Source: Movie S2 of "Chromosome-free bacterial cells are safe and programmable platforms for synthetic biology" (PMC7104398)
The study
The authors put the endonuclease I-CeuI under tight inducible control in several bacterial species and study the cells after it is switched on. I-CeuI cuts a 26-bp sequence in the 23S rRNA genes, present at six sites in the P. putida genome.

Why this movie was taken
It follows the nucleoid DNA of Pseudomonas putida carrying inducible I-CeuI (EilR system, induced with crystal violet). Cells were stained with 100 µM DAPI (blue, reports DNA) and fixed on an agar slide containing the inducer. Single panel, blue fluorescence only, Nikon Ti Eclipse microscope. The methods give one frame every 15 min for about 24 h, but this file has only 22 frames, so its real interval is uncertain. No clock or scale bar is visible.

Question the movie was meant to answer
What happens to the DAPI signal in individual cells over time after I-CeuI is induced?

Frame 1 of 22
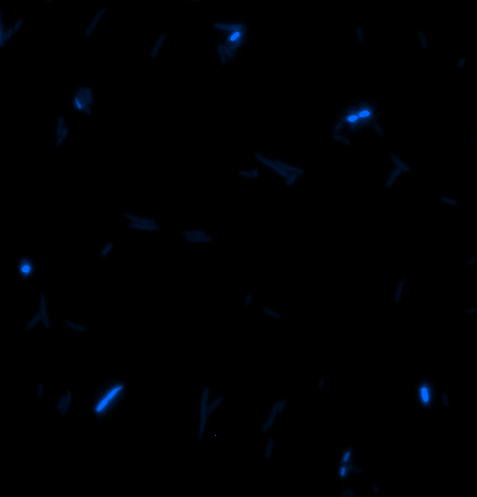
These Pseudomonas putida cells each carry a circular chromosome folded into a nucleoid, and their survival depends on keeping it intact. DAPI reports that DNA because it fluoresces strongly once seated in the minor groove, preferentially at AT-rich stretches. Crystal violet in the agar relieves EilR repression, so cells should begin making I-CeuI, which can cut the chromosome at six 23S rRNA genes. In other bacteria, RecBCD-type enzymes chew DNA inward from broken ends and repair copies an intact sister; if every copy is cut at the same sites, repair has no clean template and degradation can win. The movie asks whether the DNA signal then declines cell by cell.

At this starting point the population holds DNA but stains very unevenly. Most rods, single or in small clusters, are only faintly labelled, while a handful are many times brighter, including one long rod labelled almost end to end and two end-to-end pairs that look like recently divided or dividing sisters. A tenfold difference in DNA is unlikely, so the bright cells have probably admitted more DAPI, through a leakier envelope or weaker efflux, and some may already be compromised. Faintness alone therefore cannot be read as DNA loss; the later change within each cell is the meaningful measure.

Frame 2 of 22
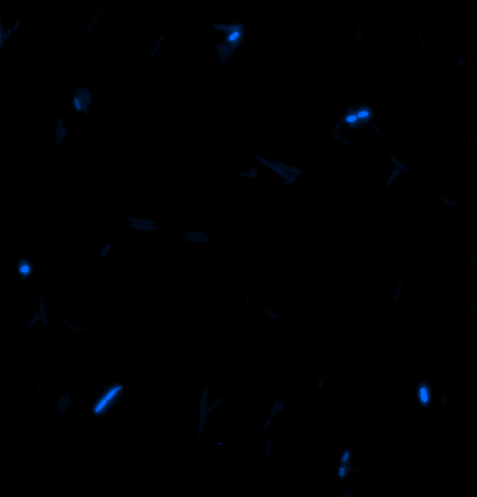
Most cells are holding their DNA stain; the field around them has darkened. The faint rods and the Y-shaped group fade toward background and keep their outlines, but the bright cells lose about the same absolute amount of signal, with no proportional loss. That fits a lower background or black level rather than chromosome digestion, bleaching or DAPI being pumped out, all of which would take a fraction of each cell's signal. It also explains why the faintest cells seem hit hardest: a fixed loss is a large share of a weak signal. The bright cell in the small cluster is an exception, since its peak falls by about a quarter, more than the shared loss. Its DNA may be loosening or losing dye. The brightest cells are saturated at their cores, so they could lose some DNA without showing it. No cell visibly grows or divides.

In the long bright rod, a gap near mid-cell is now clearer, dividing the signal into two lobes. These are probably two sister nucleoids, in one cell or in two still-attached daughters. The gap was already faintly present, so either further separation or slight loss of saturated signal could have exposed it; it does not by itself show DNA cutting.

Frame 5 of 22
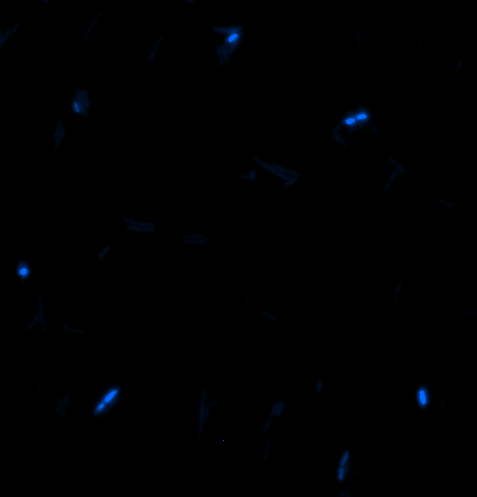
The nucleoids of individual cells are now changing in different ways, which uniform photobleaching cannot explain. In the long rod, both lobes held their form for most of the interval, then changed abruptly by this frame. One shrank to a small focus near the mid-cell gap, leaving only dim signal toward its pole, while its sister drew back from the other pole into a shorter, thicker body. This is probably nucleoid compaction, perhaps with DNA loss in the smaller lobe. In E. coli, agents that break DNA can draw the nucleoid into a dense mid-cell body (PMC12462666), but envelope damage could also compact it. The unequal response suggests the halves already behave as separate compartments.

The dimmer end-to-end pair went the opposite way, and earlier: within one frame its two compact bodies spread along the cells. Their peaks fall by about a quarter but the pair's total signal hardly changes, so its DNA has been redistributed rather than lost. Cutting could relax supercoiled loops and loosen a nucleoid this way. Other bright cells are nearly unchanged, and the faint cells fade only slightly further, so timing differs between cells.

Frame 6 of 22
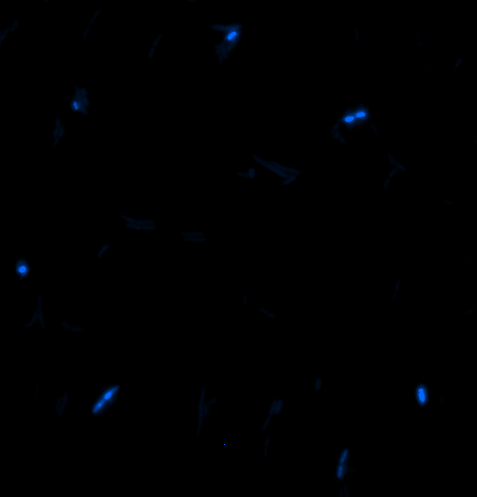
The long rod's second nucleoid is now breaking down the way its sister did one frame earlier. Its thick body has shrunk to a short focus near mid-cell, while dimmer signal fills its half out to the pole. In the sister half, the focus has weakened and the diffuse signal toward its pole has strengthened. Stain is therefore spreading out from a shrinking core, so my earlier reading of simple compaction now looks incomplete. Probably the chromosome is losing its folded organisation, and cut or partly degraded DNA is spreading through the cytoplasm; DAPI released from DNA and binding RNA weakly could look similar. The cell outline still holds the stain, so the envelope has not burst.

The labelled cell in the small cluster differs: its signal has gathered into a smaller, brighter focus, which fits compaction better. The other bright cells shrink only slightly, and the faint cells barely change, so nucleoid collapse still runs on separate schedules.

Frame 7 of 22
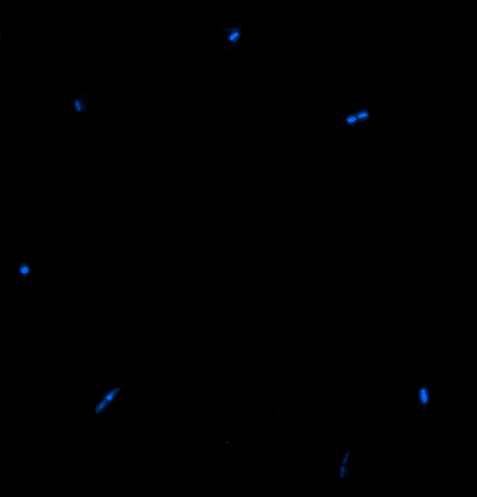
The later-collapsing nucleoid in the long rod keeps contracting, now to a small round focus near mid-cell, while its sister's focus has weakened and almost merged into the diffuse signal filling that half. That spread signal looks dimmer, but only by about as much as the whole field has darkened in this step, so the movie gives no evidence here that the released DNA is already being digested.

Nearly all the faint cells vanish together in the same step. The bright cells lose a similar absolute amount while keeping their relative pattern, so a fixed drop in background or black level probably hid the faint cells. They need not have lost DNA, and weak signal filling a rod can no longer be seen. The dimmer end-to-end pair also fades by little more than this shared drop.

The labelled cell in the small cluster has changed shape: its short bright focus has lengthened again along the cell. Allowing for the shared drop, its peak has not fallen, so its DNA has probably decondensed after a brief compaction rather than being lost. The other bright cells keep dense cores.

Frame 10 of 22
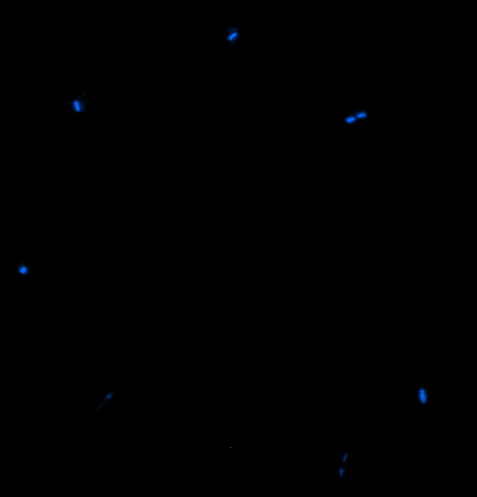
The long rod is losing the DNA-bound stain that had spread through its cytoplasm. Its remaining second focus first disperses, then both halves dim by roughly half per frame until the outline barely shows. The half that collapsed first ends up emptier, while the other keeps a weakening focus near mid-cell. Nucleases digesting released chromosome fragments could give this decline, and the focus may be the last packed, protected DNA; DAPI leaving through a failing envelope would look the same. Bleaching alone does not explain it, because the unsaturated parts of the compact cells lose only a few per cent per frame under the same light. The last of the three steps also includes a small darkening of the whole field, which exaggerates it.

The short labelled cell in the small cluster does the reverse: its rod-shaped signal brightens sharply in one frame and stays bright. A chromosome could not be copied to this extent in a cell that does not grow, so more DAPI has probably entered. The dim end-to-end pair also draws its spread signal back into small, brighter clumps, suggesting that its DNA is condensing. The remaining bright cells keep dense, narrower cores.

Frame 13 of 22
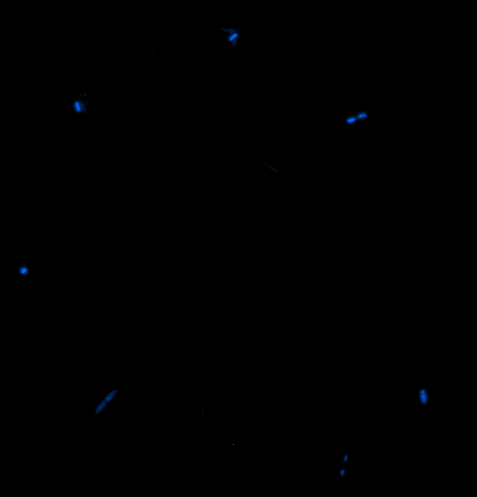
The long rod is taking up stain again throughout its cytoplasm, while no organised nucleoid re-forms. Its signal rises over two frames, mostly in the second, fills both halves almost to the poles and returns the spread stain to about the level it had before the recent dimming. It then dips as the last focus near mid-cell blends in. A broken chromosome is unlikely to be resynthesised this way, so digestion cannot explain most of that earlier dimming. More probably, DAPI has re-entered through a failing envelope, or is no longer exported, and binds scattered DNA fragments and RNA.

Some faint neighbours become visible again as well, including those around the top cluster's bright cell and the thin rod near the centre. A small rise in background helps at the first frame, but it reverses in the next two and cannot account for the rest; dye entry into these cells probably can. The compact cells do not gain: the bright lone rod's peak falls by about a fifth, and the others, where unsaturated, also dim. The dim end-to-end pair keeps tightening into two small bodies, so its remaining DNA probably stays condensed, or its spread portion is being lost.

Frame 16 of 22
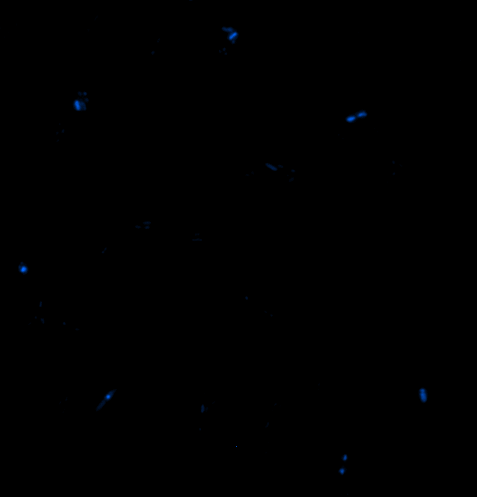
The long rod's remaining DNA is gathering into a compact focus again, close to where the last one blended into the cytoplasm. The focus appears abruptly in the first frame of this interval and persists, about half again as bright, while signal along both halves fades. Surviving DNA has probably condensed as scattered fragments were digested or lost their stain, though DAPI shifting onto an already dense core would look similar. The blending at frame 13 was therefore not the end of organised DNA; yet a single focus is not a restored nucleoid.

Faint cells across the field regain signal gradually, from about ten visible bodies to forty, nearly all lying within rods seen at the start, so the disappearance at frame 7 did not mean their DNA was gone. Meanwhile the unsaturated compact cells all dim together by about 5–7% per frame. A brighter exposure or rising background cannot produce both trends, so dye entry through a leakier envelope, or weaker efflux, is the better reading for the faint cells. The shared decline fits photobleaching or slow dye loss, without excluding slow DNA loss. The dim end-to-end pair brightens as two tight bodies, favouring condensation over continued DNA loss.

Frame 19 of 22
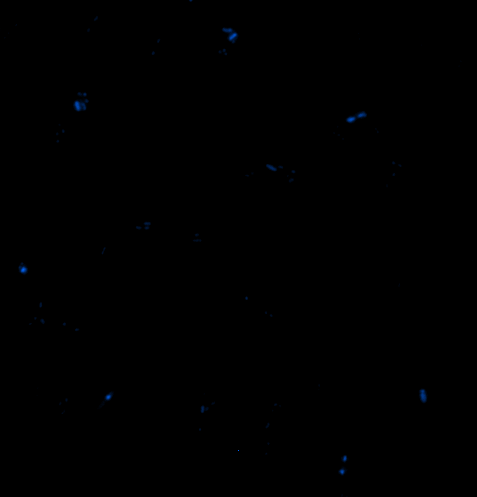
The long rod is losing nearly all the DNA-bound stain outside its focus. Both halves fade steadily until only a short remnant beside the focus and a trace of the longer half remain. The focus persists without brightening, dimming by about a tenth, no more than the intact-looking compact cells. The scattered material is therefore probably being digested, or losing its stain, more than it is being gathered in, which weakens my frame 16 picture of ongoing condensation. Packing by nucleoid proteins could shield the core from nucleases, though a retained focus does not mean an intact chromosome.

The faint cells keep gaining DAPI signal frame by frame, and more of them become visible, as small compact bodies rather than filled rods. Their weaker diffuse signal, if it remains, would lie below what this display can show, so the bodies alone do not prove that each chromosome has shrunk. Meanwhile the bright lone rod, the brighter end-to-end pair and the other compact cells dim together, by about 13–18%. These opposite trends argue against an exposure increase and favour continued dye entry or failing efflux in the faint cells. No cell visibly grows or divides. The other end-to-end pair stays as two tight bodies, so DNA loss remains far from universal.

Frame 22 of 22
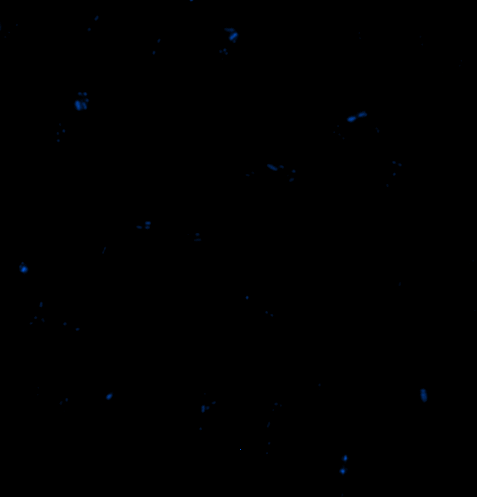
The long rod is now losing stain from its last DNA-rich focus as well. The focus dims at every step, by about a quarter overall, to a small oval; the remnant beside it fades but is not wholly lost, and the trace of the longer half disappears. The compact cells dim by about 13–18% over the same frames, so most of the focus's decline is shared with them. Only the excess could mean that digestion or loosening has begun to reach the packed core, and loss of DAPI could look similar.

The clearest sudden loss is elsewhere. One rod beside the top cluster's bright cell, which had been gaining stain, drops by more than half within two frames while its bright neighbour fades only slowly. An event within that cell is likely, such as envelope rupture, dye loss or DNA breakdown, though tilting out of focus is possible. The dim end-to-end pair keeps two tight bodies at steady brightness. More of the faintest cells reach visibility, though a few flicker or fade, so dye entry remains likelier than DNA gain. With no visible growth or division, the movie ends with near-complete signal loss across most of one rod, not uniform loss across the population; DAPI alone cannot prove that I-CeuI cutting caused it.

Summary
P. putida folds its chromosome into a nucleoid. Induced I-CeuI can cut it at several 23S rRNA genes, and RecBCD-type nucleases can then digest the ends (PMC9084601). DAPI reports DNA, but also dye entry, efflux and packing. The movie's legend says the chromosome was lost in 450 min; the frame interval is uncertain, so I use frames.

At frame 1 most rods stained faintly along their length and a few very brightly. The long rod's nucleoids collapsed one after the other (frames 5–6). Its spread stain faded by frame 10, returned to its frame 8 level by frame 12, and faded again while a focus re-formed at frame 14. By frame 22 only a small, dim oval remained. The dim end-to-end pair spread out by frame 3 with little loss, then tightened into two bodies by frame 13. The other bright cells kept their bodies and dimmed together, by about 5–6% per frame late on. A fixed drop in background hid most faint cells at frame 7; they reappeared as small foci from about frame 11. One rod beside the top cluster gained stain, then lost over half of it in frames 20–22. No cell visibly grew or divided.

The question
Partly. After induction, DAPI signal falls in the bright cells, but not at one rate and not to zero. The long rod gives the clearest loss (frames 1, 5, 10, 22), interrupted by full recovery of its spread stain around frame 12, so part of that loss was dye, not DNA. The compact cells' parallel decline fits bleaching or slow dye loss as well as slow DNA loss. The dim pair condenses, and the faint cells gain focal signal. Their apparent loss at frame 7 does not count, because the whole field dropped by a similar amount. Chromosome breakdown is plausible for the long rod, but complete loss across the population is not shown. In the companion E. coli control without I-CeuI, most cells brighten over the first frames, then dim only modestly and keep rod-shaped bodies over 77 frames; this supports dye entry without cutting. That control is another species, and exposure may differ, so the P. putida changes cannot be assigned to cutting alone.

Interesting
1. Faint rods reappear as foci, often two along one former rod (frames 1 versus 22). They gain signal while the background does not rise, so the gain is fairly sure; loss of the diffuse signal is not, since it may lie below the display's black level. The foci could be compacted sister nucleoids, digestion-resistant remnants or polyphosphate granules, which DAPI also stains (PMC7203516) and P. aeruginosa spaces along its long axis when starved (PMC9239181). In the E. coli I-CeuI movie some long rods also break into rows of foci. Test with a polyphosphate-kinase mutant, a tagged nucleoid protein and labelled loci near and far from cut sites.

2. The long rod's halves collapsed one frame apart (frames 5–6), suggesting separate compartments with different enzyme levels or damage timing. Moderately sure of the order, unsure of the cause, from one rod. Test with a membrane dye and fluorescently tagged I-CeuI.

3. Single cells gain or lose stain abruptly: the small-cluster cell brightens at frame 8, the long rod refills at frames 11–12, and the rod beside the top cluster empties at frames 21–22. Leaky envelopes or failing efflux could explain the gains, and rupture the loss; this is a tentative guess. Test with propidium iodide, efflux mutants and a genetically encoded DNA label, with and without I-CeuI.

